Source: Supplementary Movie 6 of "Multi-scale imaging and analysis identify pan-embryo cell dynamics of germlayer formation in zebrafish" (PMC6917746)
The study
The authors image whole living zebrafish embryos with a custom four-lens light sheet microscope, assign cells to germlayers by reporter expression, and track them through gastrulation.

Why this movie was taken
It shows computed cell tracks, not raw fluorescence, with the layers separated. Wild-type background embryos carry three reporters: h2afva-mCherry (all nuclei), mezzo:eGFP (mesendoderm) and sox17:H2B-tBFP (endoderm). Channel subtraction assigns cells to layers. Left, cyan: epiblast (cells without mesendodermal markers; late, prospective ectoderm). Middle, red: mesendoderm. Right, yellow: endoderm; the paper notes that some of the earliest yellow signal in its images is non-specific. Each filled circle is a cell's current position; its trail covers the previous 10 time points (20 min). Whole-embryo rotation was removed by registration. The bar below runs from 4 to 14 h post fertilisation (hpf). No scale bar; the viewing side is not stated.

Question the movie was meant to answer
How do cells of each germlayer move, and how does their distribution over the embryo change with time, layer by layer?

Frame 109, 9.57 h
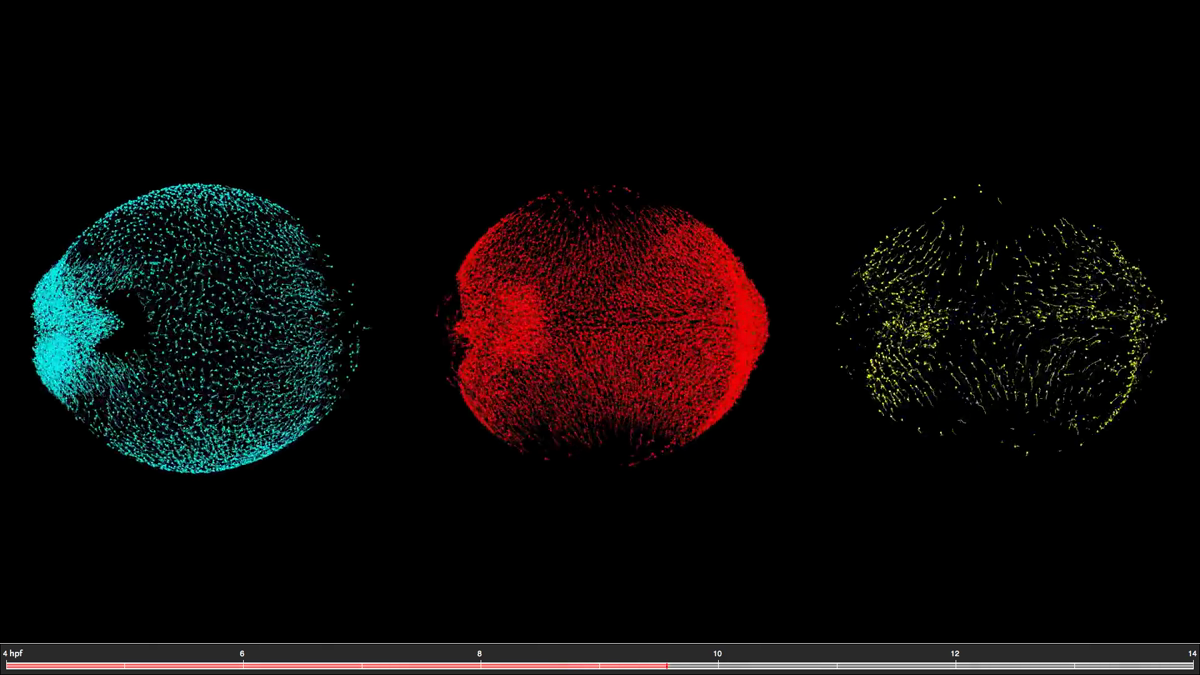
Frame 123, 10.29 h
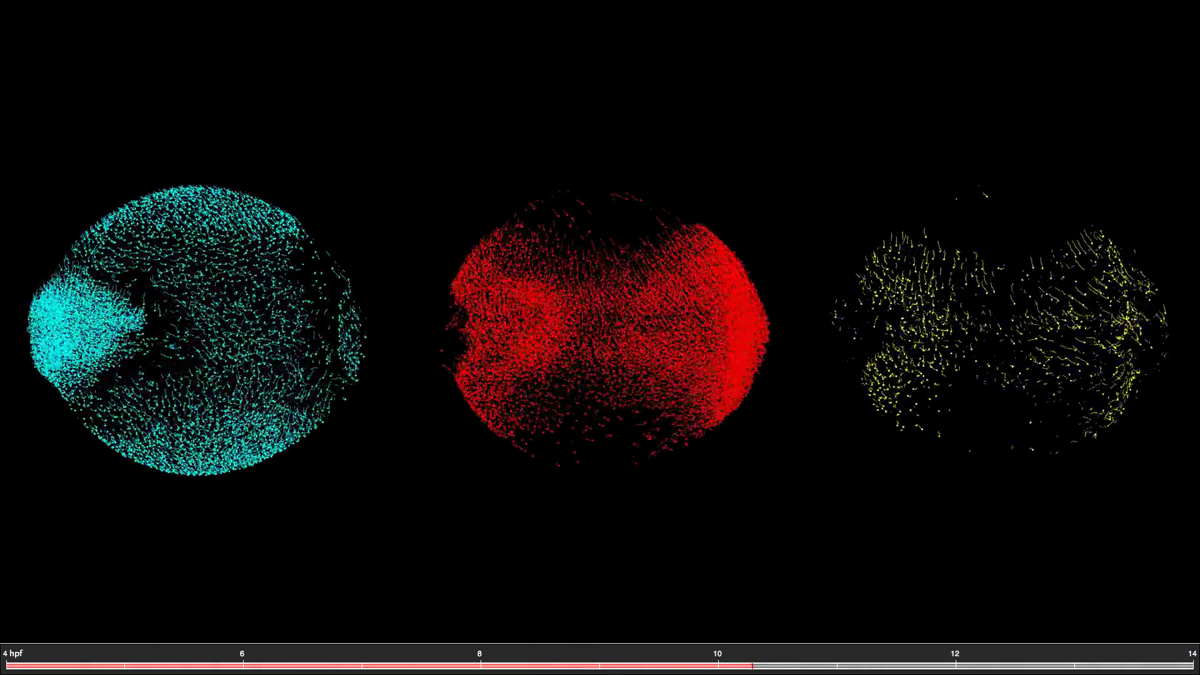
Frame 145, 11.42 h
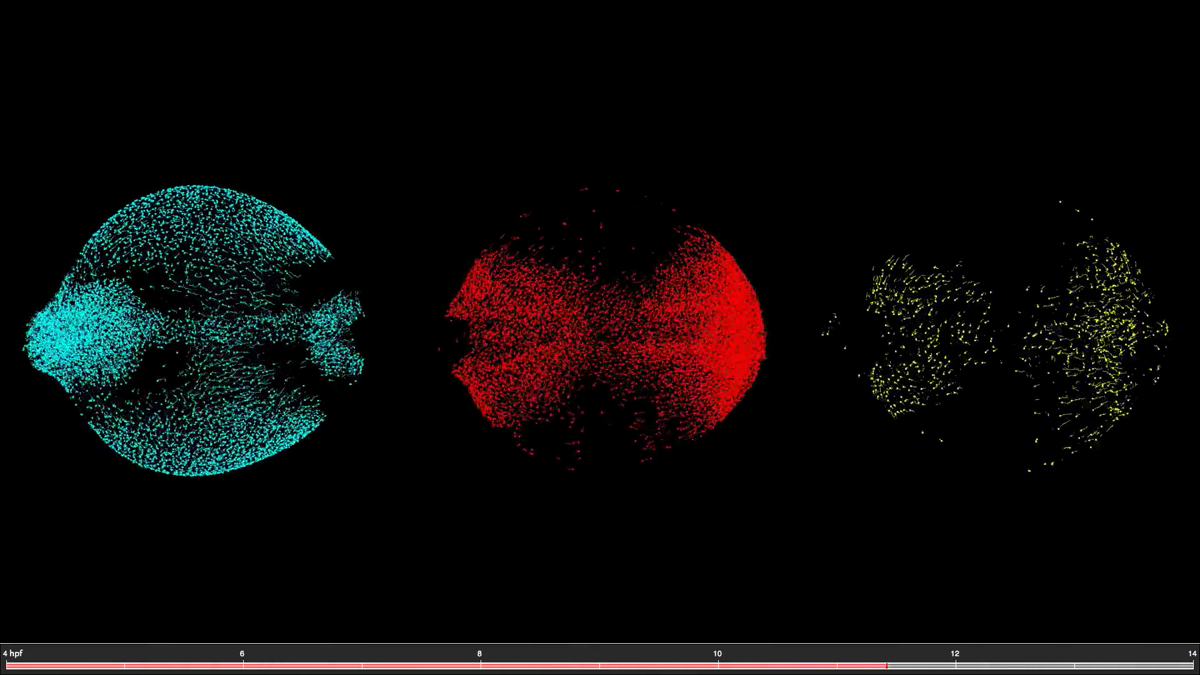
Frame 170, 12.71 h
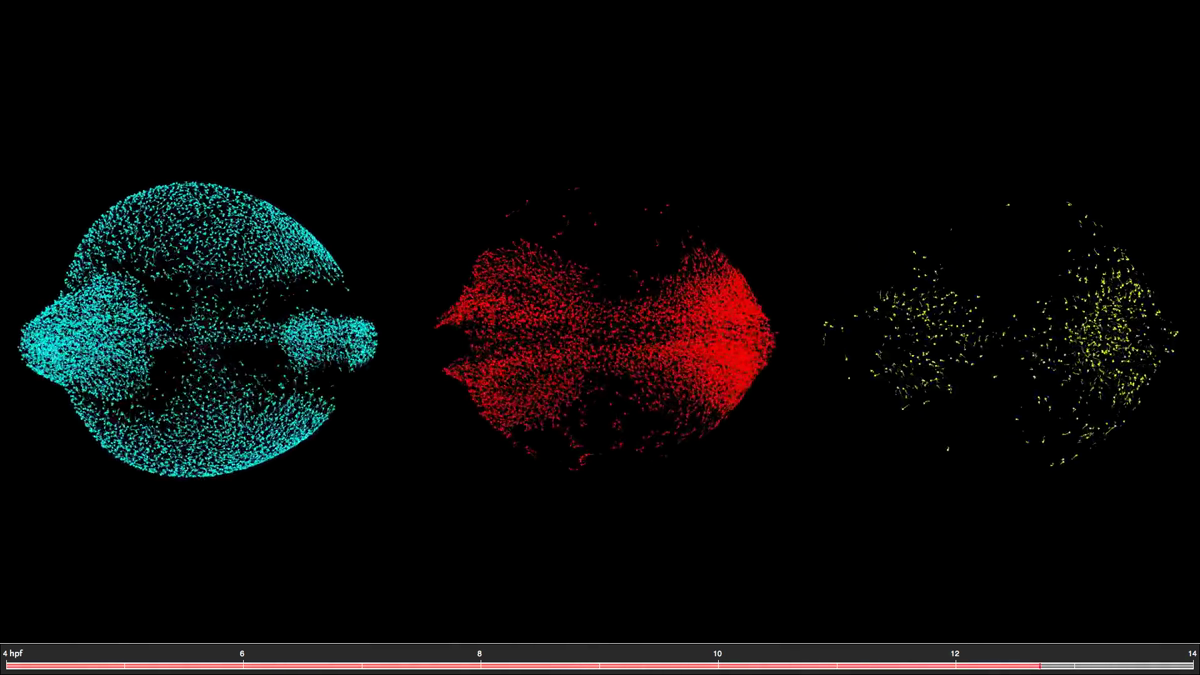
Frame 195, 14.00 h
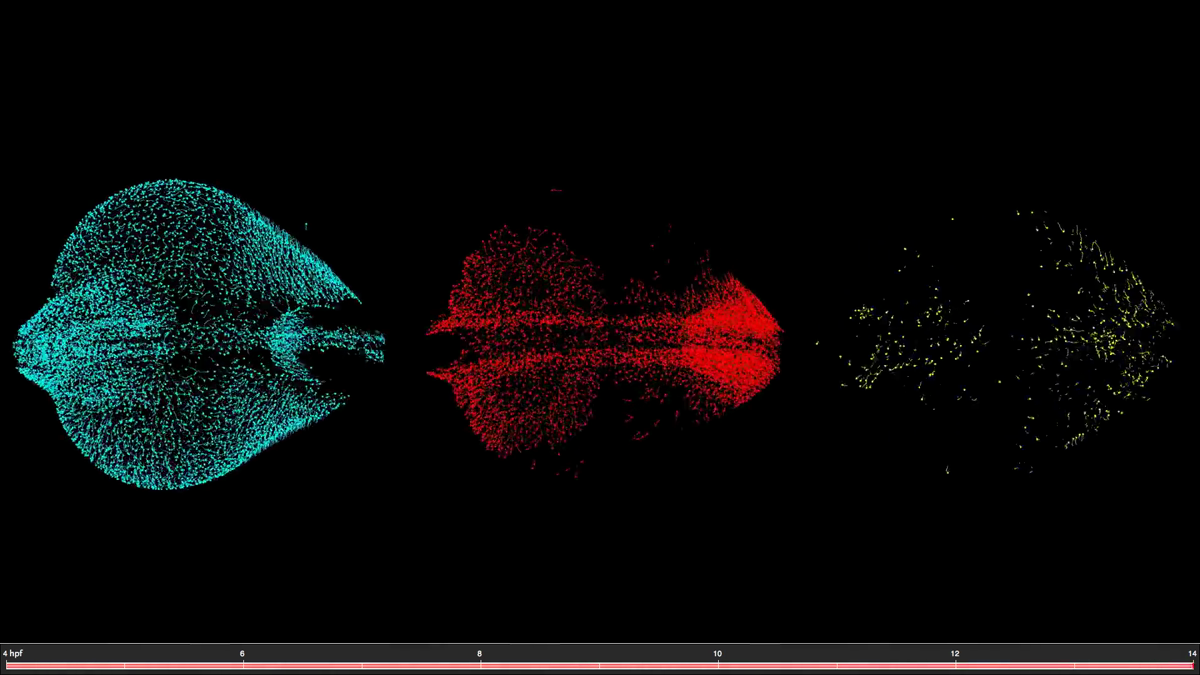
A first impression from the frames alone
Anterior mesendoderm reverses from convergence to lateral spreading. Seen: the anterior field narrows until about 12.3 h, then both lobes widen and thin. Trails within the lobes look curved around 12.6-13.1 h and are often directed outward near the lateral borders by 13.7-14.0 h. Mid-trunk width stays level and the tailbud narrows, so a whole-embryo change of view is a poor explanation. Inference: head or anterior lateral plate mesoderm, or spreading prechordal derivatives, may switch to outward migration; displacement by the thickening brain is another possibility. Head mesoderm dispersal is known in general, but the timing and symmetry of this reversal merit measurement.

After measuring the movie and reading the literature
Outer head mesoderm turns outward as eyes form
In one tracked zebrafish embryo, the outermost mesoderm cells beside the head stop moving towards the midline at about 11.5 to 12.5 hours and then move outward, but the overlying outer layer moves outward there too, so whether the mesoderm migrates, is carried or is pushed remains untested.

First, what was not tested: cause, cell identity, left-right symmetry and origin from 9 h. All velocities come from one embryo, in projected pixels. Back-tracing failed: the only long track moved inward.

Between 9 and 11 hours, mesendoderm beside the zebrafish head moves towards the dorsal midline, as in the trunk. The first reader saw this stop and reverse. The widths agree: the anterior red field narrows and then widens, but the turn comes at 12.2 h only in the most anterior strip and at 10.1-11.7 h behind it. The trunk is not level, as the reader thought; it narrows.

Linked dots show that cells move, not only the border. Taking the motion opposed on the two sides, cells 75-115 px from the midline in the posterior half of the lobes went from -4.8±0.5 px/h at 10.8 h (65 segments) to +5.8±0.9 at 12.7 h (63) and +7.1±0.8 at 13.6 h (96). Further forward the turn is later. Cells 30-50 px from the midline do not reverse, and the trunk keeps converging. Against this, raw upper-side motion is mostly not outward in 2 of the last 3 windows, because the whole field drifts; relative to the inner lobe cells, both sides move outward in 3 of 3. Some cells may also enter the class, since the outer count rises and then falls.

The ectoderm moves outward at the same late times in 8 of 8 outer comparisons, and faster than mesoderm in 5 of 8. The outline and the dense neural field widen there, the mesoderm forms a fringe round the head, and raw images show a ring opening round the eye. I therefore favour late shared flow plus displacement by brain and optic vesicles. Two results resist this: at 10.8 h the layers move oppositely in the posterior lobe, and mesoderm is faster in 3 of 8 comparisons. Active migration is not excluded.

Another movie helps little: Movie 2 shows the right lobe widening, but its flow is mixed and the embryo rotates.

The source paper proposes a flow common to the layers and draws paired anterior swirls without arrowheads. I found no description of the reversal, but Fig. 5 was not opened. Lateral bulging of the optic vesicles at 10.5-15 hpf is known, and displacement of prechordal mesoderm by neural growth is stated for vertebrates. What remains new is the timing and the restriction to outer cells. The deposited 3D tracks (idr0068) could test whether mesoderm outruns ectoderm.

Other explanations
1. Active outward migration of lateral head mesoderm, anterior lateral plate or myeloid precursors: about 25%. For: red outruns cyan in 3 of 8 comparisons; layers oppose at 10.8 h. Against: cyan is faster in 5 of 8; heart precursors of the anterior lateral plate are described as going medially. Untested: no marker.
2. Recruitment into the red class as main cause: about 8%. For: count beyond 50 px rises from 149 to 205 before falling. Against: linked cells move outward; total red area falls.
3. Prechordal/hatching gland spreading: about 7%. For: the bright anterior disc breaks up beforehand. Against: the reversing bins were converging from lateral positions until 10.8 h. Not decided, since back-tracing failed.
4. View change or registration: about 5%. For: a common drift is present and upper-side raw motion is mostly not outward. Against: roll or drift is common to both sides and pitch leaves lateral coordinates unchanged under orthographic view (inference; the projection type is not stated); trunk and head have opposite signs at once.

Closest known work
Nearest: PMC3898423 (opened by search words): eye field cells show reduced convergence and optic vesicles bulge laterally, 10.5-15 hpf. Same place and time; neural cells, and no mesoderm measurement in the passages seen.
PMC6612195 (opened by search words): zebrafish head mesoderm gene expression, with medial zone and lateral strips; its introduction says, for vertebrates, that prechordal mesoderm is displaced caudally and laterally by anterior neural plate growth. Fixed embryos, no velocities.
PMC6917746 (source, opened): shared flow and anterior swirls; reversal not described in what I read.
PMC7916704 (opened by search words): anterior lateral plate heart precursors move medially, the opposite direction.
PMC6710290 (not opened; abstract): in toto imaging of lateral plate mesoderm; could contain the same movement.
Left as new: the timing, its axial difference, and its restriction to the outer cells, in one embryo.

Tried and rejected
Window cross-correlation locked at zero for sub-pixel motion; it returned near-zero values everywhere, including the lobes, and is treated as uninformative. Raw per-side velocities did not show outward motion on the upper side in 2 of the last 3 windows; reported as contrary evidence and handled by drift removal. Back-tracing over 45 frames gave one track, moving inward. Movie 2 flow before about 13.5 h is dominated by rotation and includes contrary values. The earlier claim that mesoderm outruns ectoderm across the posterior half of the lobe was narrowed: at 50-75 px and 12.7 h cyan is faster (4.5 against 2.2 px/h). The 403 px panel offset was estimated by eye, so layer matching is approximate.

